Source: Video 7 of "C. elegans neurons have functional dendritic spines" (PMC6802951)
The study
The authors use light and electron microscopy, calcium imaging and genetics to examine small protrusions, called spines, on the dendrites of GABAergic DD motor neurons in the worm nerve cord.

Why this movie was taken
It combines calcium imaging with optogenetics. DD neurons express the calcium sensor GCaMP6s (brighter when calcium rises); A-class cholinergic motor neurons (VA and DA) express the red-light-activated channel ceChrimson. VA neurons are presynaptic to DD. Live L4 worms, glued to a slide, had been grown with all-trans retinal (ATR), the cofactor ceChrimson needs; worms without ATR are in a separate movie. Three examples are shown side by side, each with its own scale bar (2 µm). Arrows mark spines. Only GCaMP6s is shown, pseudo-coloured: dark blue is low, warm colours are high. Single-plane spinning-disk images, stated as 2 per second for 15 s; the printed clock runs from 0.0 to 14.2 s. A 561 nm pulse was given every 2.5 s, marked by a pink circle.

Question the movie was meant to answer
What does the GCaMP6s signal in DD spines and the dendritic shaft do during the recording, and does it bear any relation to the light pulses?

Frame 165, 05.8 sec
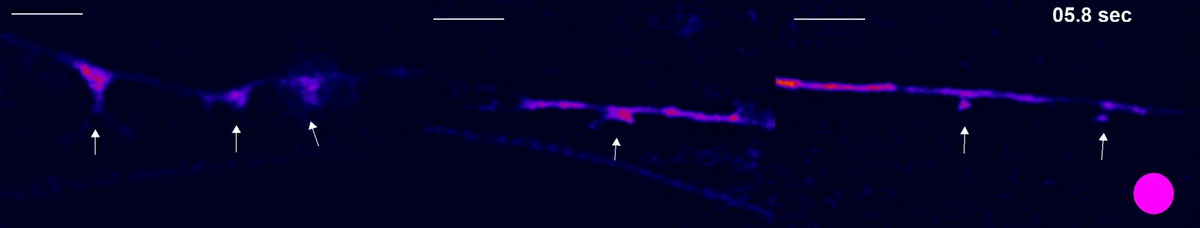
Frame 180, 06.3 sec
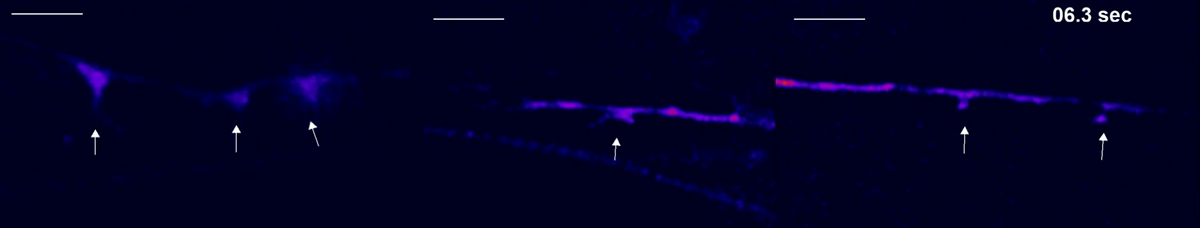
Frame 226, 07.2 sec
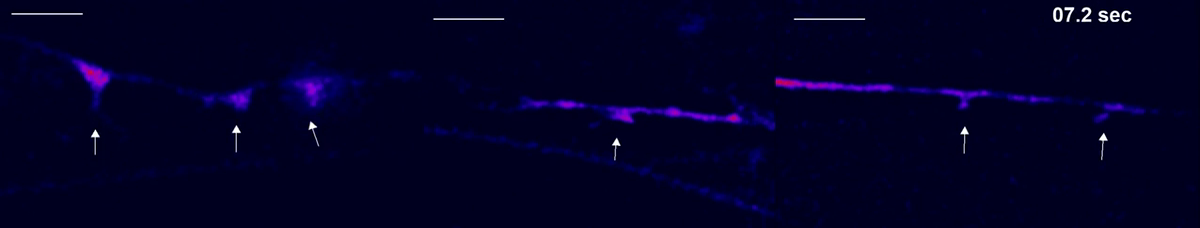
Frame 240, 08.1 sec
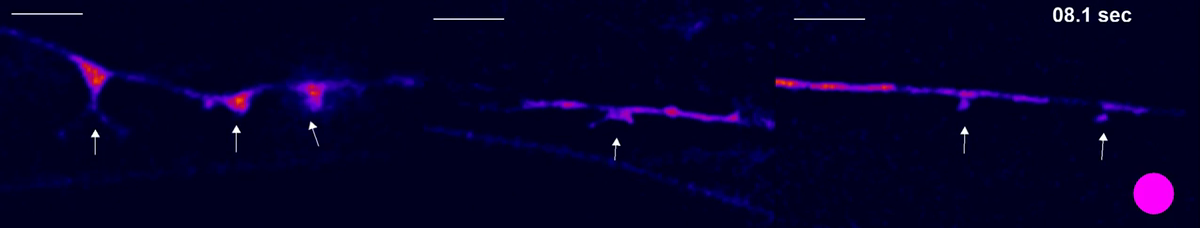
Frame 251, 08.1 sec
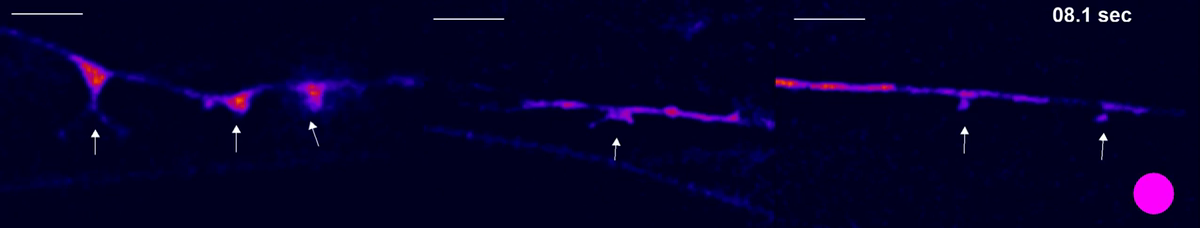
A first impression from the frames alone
The strongest pulse-linked signal moves along the dendrite, from the first spine to the second and third. Seen: at the first three pulses the first spine's base is the brightest site. From 8.1 s the second and third spines join it, and by 12.8 s they exceed it. Dendrite beyond the third spine, barely visible early on, is bright from 8.1 s. Both later spines end far above their starting signal. Inference: repeated VA drive may recruit contacts one after another, through facilitation, summed calcium or a lowered local threshold, so spines on one dendrite would have different input histories. The main rival is a slow tilt through the single focal plane, because the first spine's stalk fades over the same period.

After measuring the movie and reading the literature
Spine brightness shift coincides with worm's rocking
In one of three worms, two nerve-cell spines and the dendrite beyond them grow brighter over repeated light pulses, but the body turns about 5 degrees in the image at the main change and spine-to-spine shifts nearly as large occur in worms that cannot respond to the light, so recruitment of spines one after another is not supported.

What was claimed. In one example, light pulses seem to light up the first spine, then the second and third, as if drive recruited contacts in turn.

Main limit. This recording shows one plane and no calcium-independent fill. The decisive test, a fill or volume imaging, cannot be run on it.

What is seen. The brightness change is real, in 1 of 3 ATR examples. At the first three pulses the base of spine 1 is brightest; at the sixth, spines 2 and 3 exceed it (149 and 150 against 111). Between pulses they end at 2.4 and 2.0 times their early level. But nothing travels. The spine 1 base ends at 1.8 times, and the first rise comes in all three spines together with no pulse between. Measured against the spine 1 base, spines 2 and 3 first dip, then finish only 1.35 and 1.11 times their first-epoch ratio.

What coincides with the split. At images 15 to 17, across the fourth pulse, spine 2 rises 1.73-fold and spine 1 only 1.05-fold, while the far dendrite drops 0.3 um. Over the recording the cuticle line turns about 5 degrees. Far-dendrite position ranges 16.7 pixels here, against 0.8 to 4.5 for shafts tracked in the other five examples. Spine shapes change and the spine 1 stalk fades. I infer tilt through the focal plane, over a shared rise. Probability that movement dominates the difference between spines: about 60%.

What speaks against me. Image-to-image changes in position and brightness are unrelated outside pulses, and spines in another worm also correlate with this worm's motion after detrending, with opposite sign. So the correlations of 0.80 to 0.94 are weak evidence; the argument rests largely on one coincident event. Motion does not explain the spine 1 rise. The last two pulses raise spines 2 and 3 more than spine 1 with little in-plane motion.

What speaks against recruitment. The two other ATR examples show no lasting build-up. Spine-to-spine ratios drift up to 1.8-fold in two of three no-ATR examples, where ceChrimson lacks its cofactor. Pulse images are brighter even in cuticle and in no-ATR spines, so pulse peaks are not pure calcium.

In print. The paper shows pulse-linked and spreading signals but no stepwise recruitment; its Figure 4E appears to use another example. False signals from depth shifts are known in mouse.

Verdict. Observation confirmed; recruitment not supported, not excluded. A fill excited away from 561 nm is needed, since 561 nm also drives ceChrimson.

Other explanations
1. Dendrite-wide calcium rise, spontaneous or evoked, with unequal spines (about 22% as the main cause). For: spines 1, 2 and 3 rise together between pulses; Video 6 and Figure 4A-D show shared spontaneous transients. Against: the spine 1 base stays flat at the split (x1.05), the stalk fades, and shaft 2-3 falls to 0.66.

2. Successive recruitment by facilitation or summed calcium (about 12%). For: baseline steps at pulses 5 and 6 are larger in spine 2 (1.19, 1.41) and spine 3 (1.14, 1.28) than in spine 1 whole (0.96, 1.12), while the far end moves only 1.1 and 0.2 px. Against: shared first rise; jump size shows no trend (spine 2: 2.3, 1.3, 2.2, 2.5, 1.8, 1.7); 0 of 2 other ATR examples build up; ratio drift also occurs without ATR.

3. Light-evoked muscle contraction driving the rocking. Plausible from established knowledge of A-type neurons; untested. It would be a cause of rocking, not a separate reading of the brightness.

4. Pulse-image optical gain or light leak. Panel 1 cuticle peaks jump about 1.0-1.9x on pulse images (from the values), panel 2 cuticle 1.02-1.34x; no-ATR spines in A and B jump 1.1-2.2x at pulses 2-6 (B shaft up to 3.0x), panel C 1.04-1.14x. It can inflate pulse peaks, not between-pulse trends.

5. Bleaching, rescaling, saturation (small). Panels 2 and 3 do not rise with panel 1; the 99.9th percentile around spines 2-3 peaks at 169 of 255.

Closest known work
Nearest: PMC6802951 (source, opened). Same preparation; reports pulse-linked, coordinated and spreading calcium in neighbouring spines. Differs: no shift building over repeated pulses. What would be left as new is only that build-up, and it is not established here.
PMC6057746 (passages opened): Chrimson in cholinergic neurons, GCaMP6s in GABA neurons, single focal plane; evoked transients. No spine-by-spine build-up in the passages read.
PMC7318612 (passages opened): mouse cortex; small z shifts cause false intensity changes in synapse-sized structures in single-plane imaging. Same kind of artefact, different animal and microscope.
PMC4476683 (search abstract only): ryanodine receptors and lasting change in mammalian spine calcium; related mechanism only.

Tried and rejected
- Whole-panel registration (<=0.2 px) missed the motion; local tracking found a seesaw. My first draft's 10 degrees was wrong: measured change is about 5 degrees.
- Correlation p values are not relied on: another worm's spines, as a negative control, gave p down to 0.002.
- Adjacent-image differences found no link to motion; early images alone gave none either.
- Cuticle brightness is too noisy and compressed to serve as a focus gauge on its own.
- Video 6 mCherry gives a bound from another mount, not a correction. Video 9 has one local stimulus.

